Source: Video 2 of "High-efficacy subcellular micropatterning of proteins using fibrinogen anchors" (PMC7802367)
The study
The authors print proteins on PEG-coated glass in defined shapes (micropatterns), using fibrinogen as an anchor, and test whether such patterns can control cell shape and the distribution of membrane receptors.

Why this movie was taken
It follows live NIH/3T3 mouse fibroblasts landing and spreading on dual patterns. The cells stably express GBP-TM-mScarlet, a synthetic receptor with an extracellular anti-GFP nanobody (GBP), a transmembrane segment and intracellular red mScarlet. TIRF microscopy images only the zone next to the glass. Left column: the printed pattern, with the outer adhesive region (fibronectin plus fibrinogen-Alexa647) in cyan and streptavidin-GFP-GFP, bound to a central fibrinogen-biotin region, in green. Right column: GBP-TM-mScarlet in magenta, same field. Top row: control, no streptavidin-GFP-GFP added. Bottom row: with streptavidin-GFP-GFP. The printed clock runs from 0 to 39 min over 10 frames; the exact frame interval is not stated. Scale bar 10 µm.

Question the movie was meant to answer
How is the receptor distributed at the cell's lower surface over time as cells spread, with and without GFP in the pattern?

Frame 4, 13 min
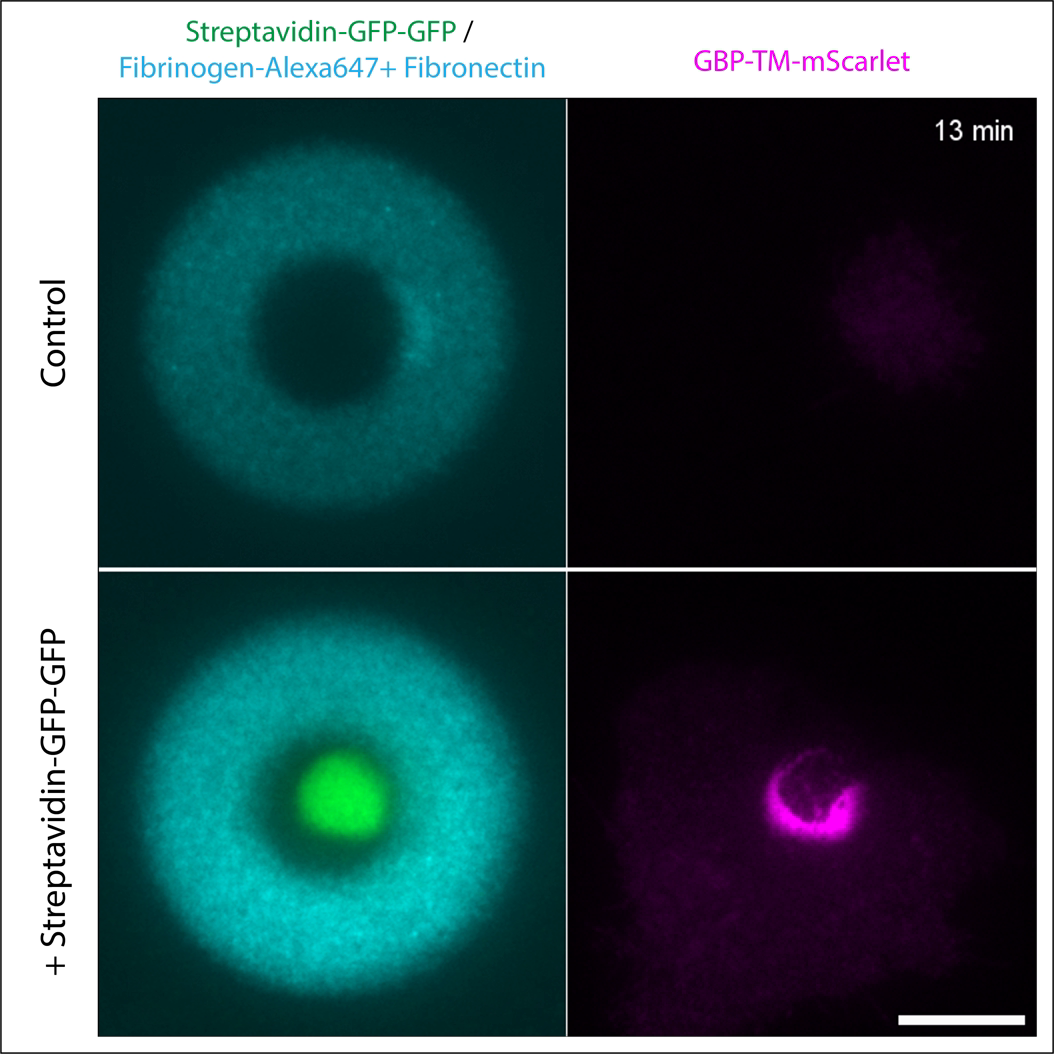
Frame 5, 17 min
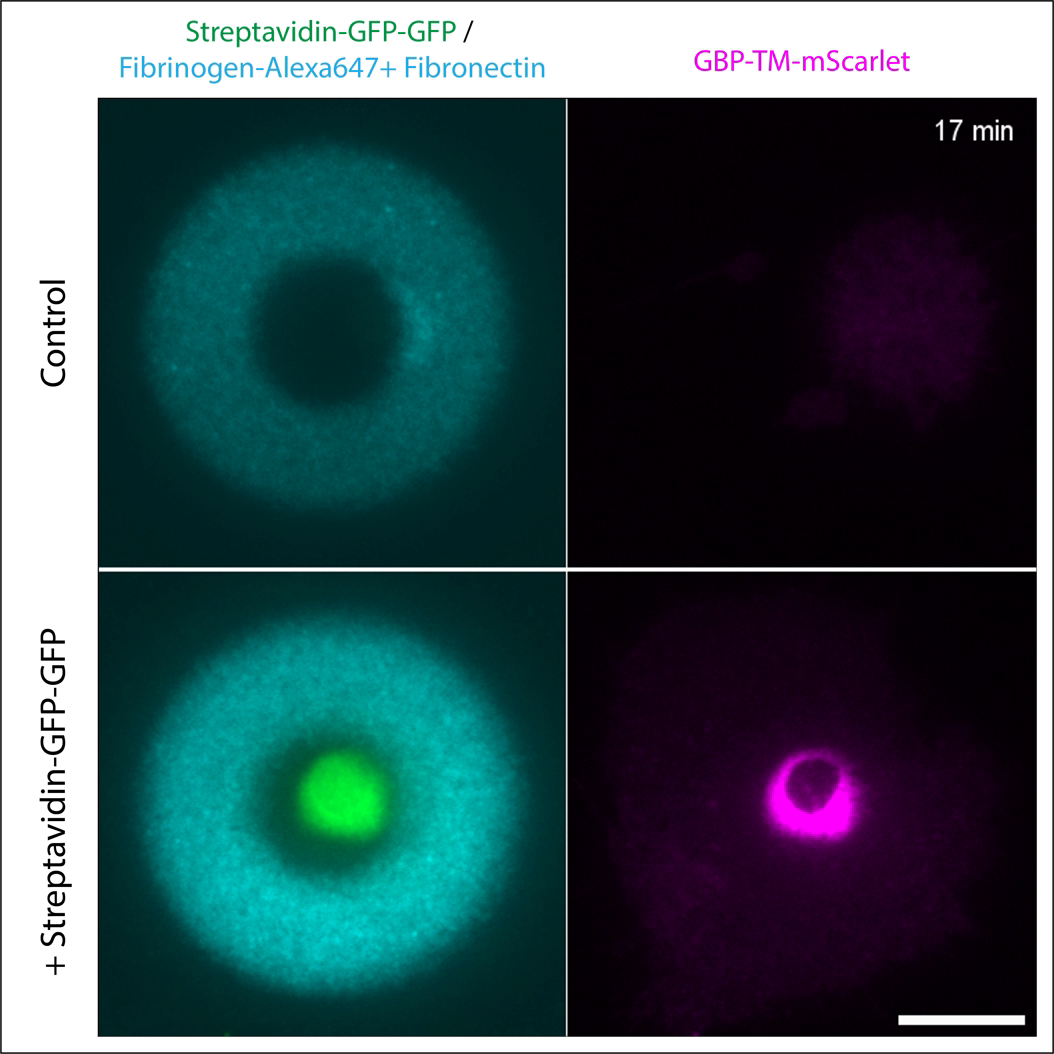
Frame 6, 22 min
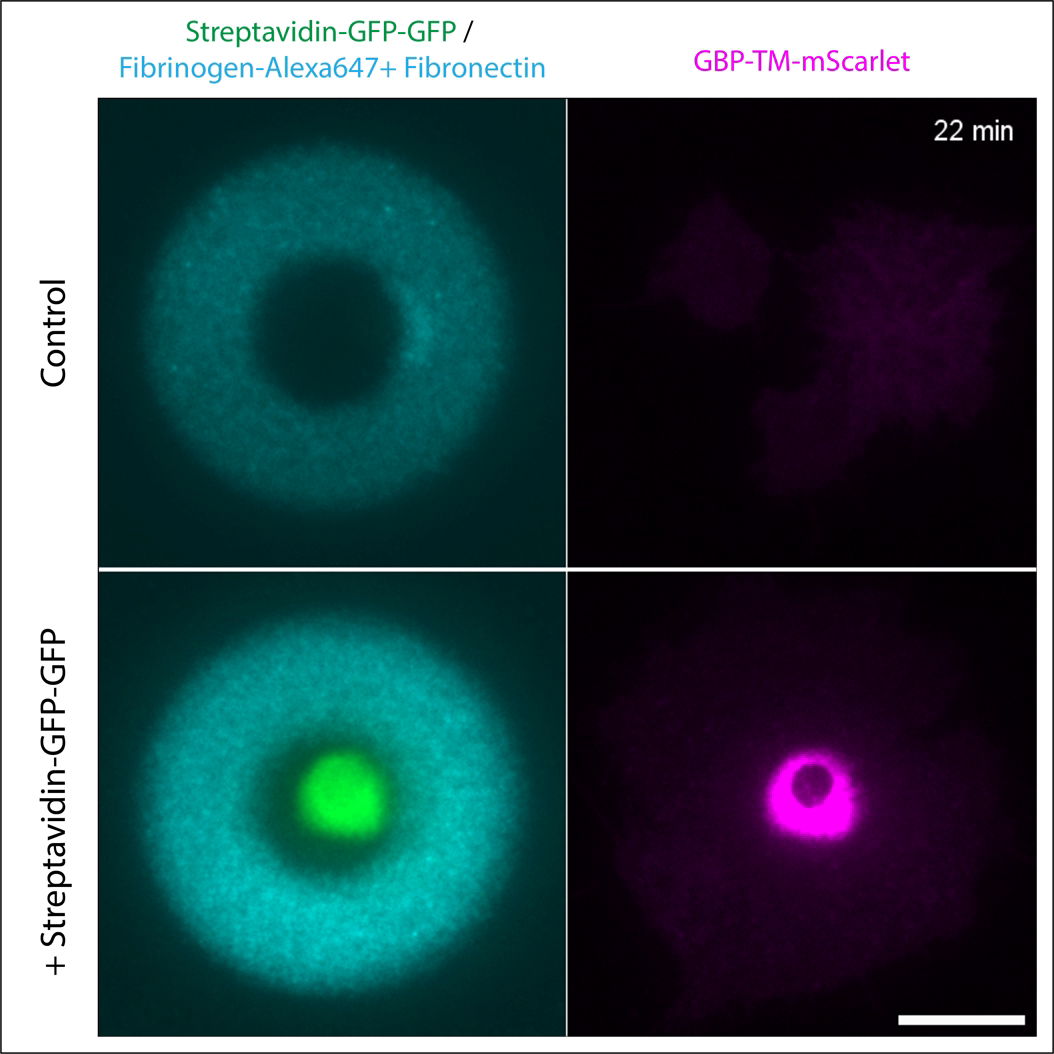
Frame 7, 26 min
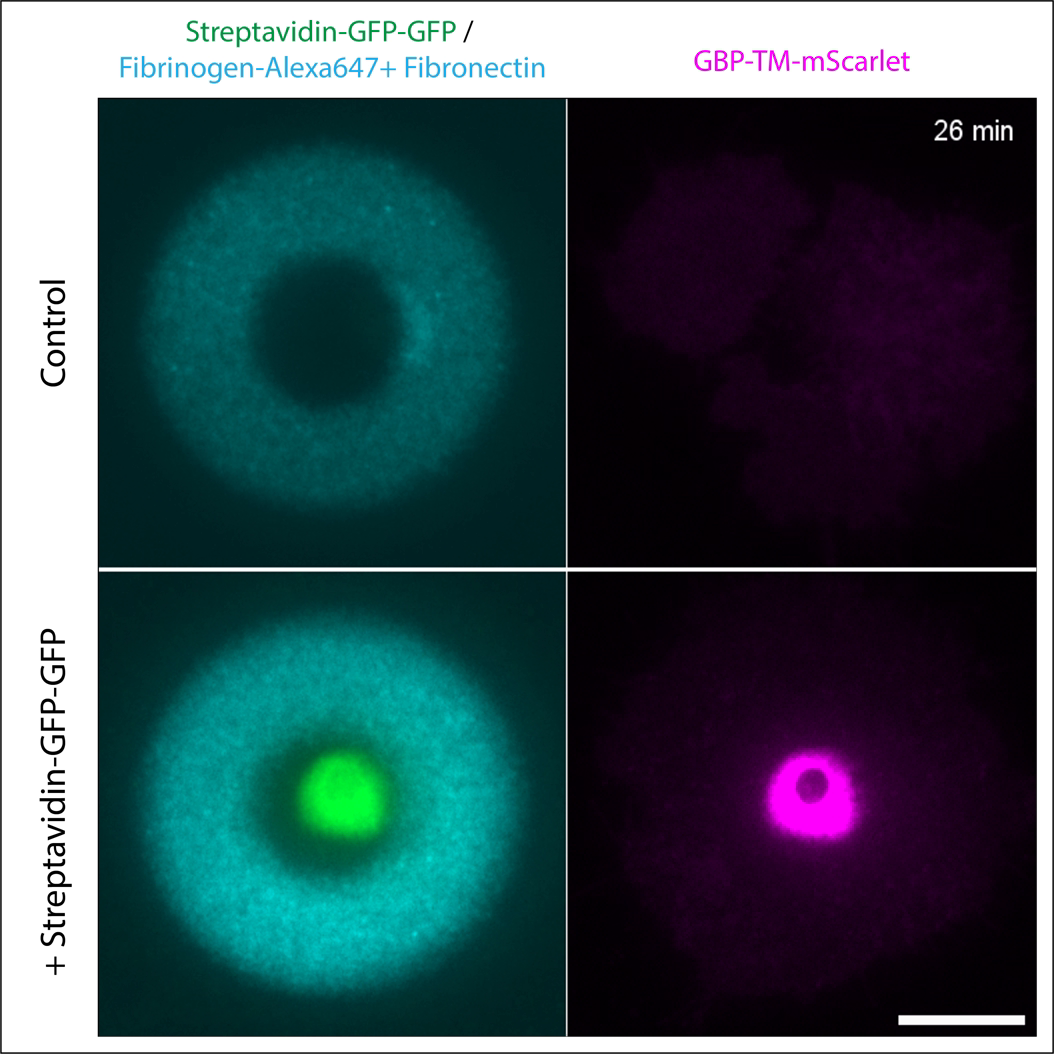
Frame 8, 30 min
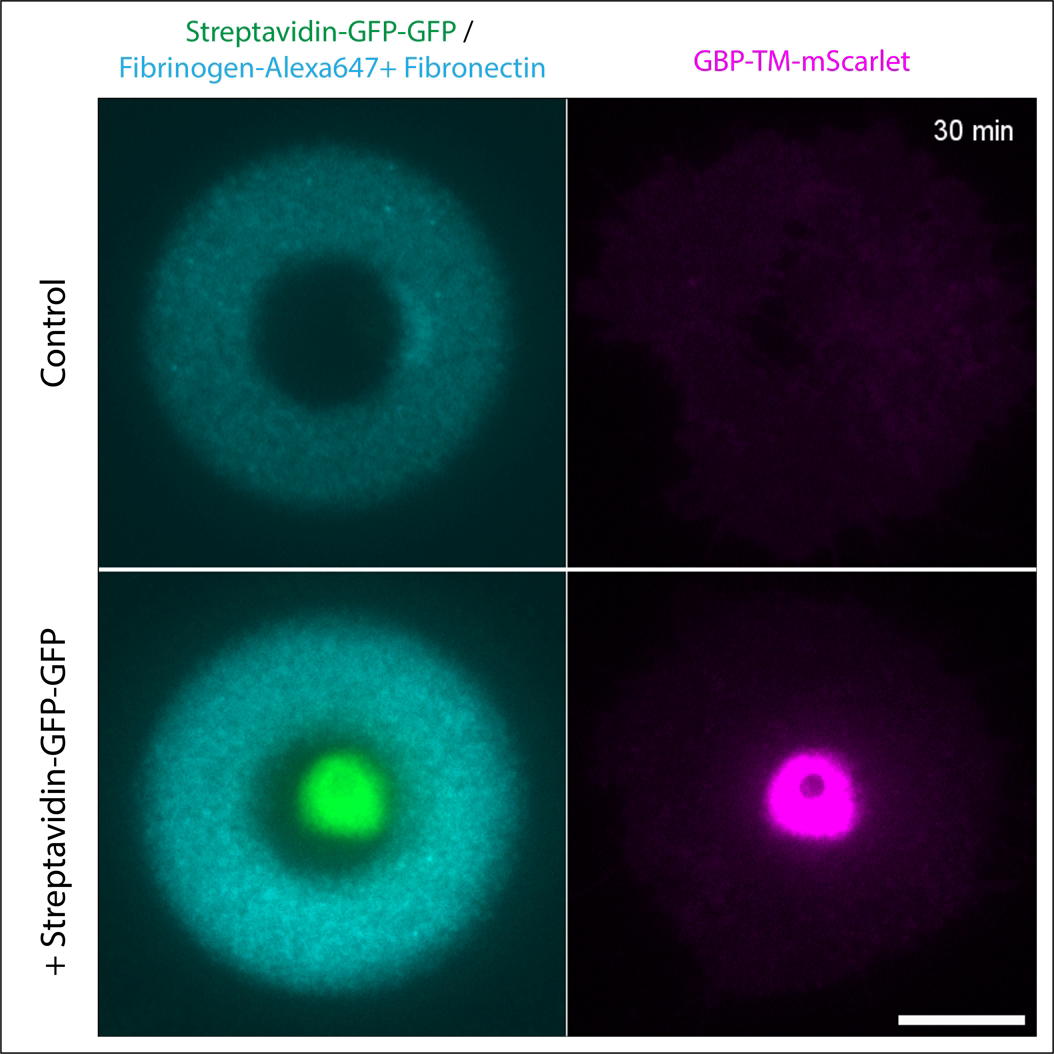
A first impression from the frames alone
Receptor fills the GFP spot as a sharp front closing inward from the rim, not as uniform brightening. Seen: a bright crescent at 13 min becomes a closed ring at 17 min, its dim centre shrinks with a sharp border, and it is gone by 39 min. Simple binding under membrane that is already everywhere in contact could brighten the spot evenly. Inference: mobile receptors may be captured by the first free GFP they meet, saturating outer sites before inner ones (a supply-limited trapping front). Alternatively, membrane may zipper onto the glass from the rim, pulled down by nanobody-GFP bonds. The mottled centre, brighter than membrane over fibronectin, favours prior contact, but glare from the rim adds to it.

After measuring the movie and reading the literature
Receptor fills its capture spot from the rim
In the one filmed fibroblast settling on a printed GFP spot, the GFP-binding receptor filled the spot as a sharp ring that closed inward at about 0.08 µm per minute; whether receptors were caught at the first free sites or the membrane was pulled down from the rim is not settled.

The cause cannot be decided from this movie: nothing marks the membrane, so we cannot see whether the dim centre touches the glass. The pattern itself is clear, in the single GFP cell filmed (1 of 1). As the fibroblast spreads over the printed spot, its anti-GFP receptor does not brighten evenly. At 8 min the cell edge is crossing the spot; at 13 min a crescent marks the side touched first; by 17 min the ring has closed around a dim hole. The hole shrinks from 2.05 to 0.55 µm radius at 0.084 µm/min and is gone at 39 min. GFP is strongest there, so missing ligand is not the cause. The ring is clipped by display, but its dim inner side is not, and the edge moves at all thresholds.

Two mechanisms remain. In trapping, mobile receptors bind the first free GFP they meet. Some edge pixels level off while the centre is dim, though others keep rising. Distant membrane loses about a quarter of its signal, unlike the control. Mottles in the hole stay put until 22 min, though the next interval falls inside the null range and the null was not ring-matched. A diffusion-and-capture simulation gives the closing time and roughly the off-centre position, with two chosen parameters, but misses radii by about 0.2 µm.

In zippering, membrane bridging the centre is pulled down from the rim. The straight-line closing fits to 0.02 µm, better than trapping at the measured depletion. In the 1 control cell the centre gains membrane signal last. The first reader's argument that the centre is brighter than ordinary membrane fails: glare from the ring predicts it, and later predicts more than is seen. I put trapping at about 50% and zippering at about 40%, possibly in sequence.

Notch on Delta (Video 3, 1 cell) fills without a dark centre, so the ring is not general to printed ligands; receptor, ligand and cell all differ.

The source paper shows the ring in Fig 6D, plots whole-spot averages in Fig 6E, and comments only that relocalization takes minutes. Rim accumulation by diffusion-limited trapping is known for VEGFR2, and both types of adhesion front are known from vesicles and theory. What is left as new is one live example of a closing receptor ring, which a mean-enrichment curve would hide.

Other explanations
Zippering / delayed contact (about 40%): membrane bridges the fibronectin-free centre and is pulled down from the rim by nanobody-GFP bonds. For: radius shrinks linearly (R2 0.998, rms 0.02 µm), better than shrinking-core trapping at the measured rate of depletion; in the 1 control cell the centre gains membrane signal last (15.9 vs about 25 outside at 30 min; 25.1 vs 28 at 39 min); the hole is no brighter than glare and darker later. Against: stationary mottles in the hole at 13-22 min. Untested: no membrane marker. A mixture is plausible: the cell edge is still crossing the spot at 8 min, so the first part of the ring is set by spreading. Uneven GFP (under 3%): GFP is maximal at the hole. Clipping or glare creating a false front (under 5%): the edge lies against unclipped dim pixels and moves at every threshold. Even, binding-limited filling (under 2%): contradicted by the hole, and simulated slow capture leaves no shrinking hole with this timing.

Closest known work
PMC5711959 (opened), the nearest: VEGFR2 on ligand-coated substrate, where receptors diffusing through the boundary of the contact surface are immediately trapped and complexes accumulate at the rim. Same: diffusion-limited trapping at a ligand zone's edge. Differs: whole-cell contact, no printed spot, no inward-closing front filmed live. PMC9317916 (opened passages): review reporting adhesion fronts of constant velocity at high ligand-receptor concentration and square-root-of-time when diffusion-limited (original papers not opened). Same: the two regimes of the rivals. Differs: vesicles and theory. PMC2991294 (opened passages): active and passive zipper in phagocytosis of beads; relevant to the zippering rival. Left as new: only the live image of one inward-closing receptor ring on a printed spot, with its speed.

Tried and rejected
Hole brightness as proof of contact: rejected, glare accounts for it. Linear radius as proof of zippering: not conclusive, but it mildly favours it because trapping matches only with a supply decline faster than measured. Weak GFP at the hole: rejected. Pre-cell glass pattern or GFP texture as the source of the mottles: not supported (pre-cell r 0.13, 0.03, -0.02, -0.16; GFP r -0.12, -0.18, -0.07, 0.32). Slow, even capture: rejected by simulation. Notch movie as repeat: no dark centre. Checks (no output) and 19 (crash) were redone as 26 and 27.

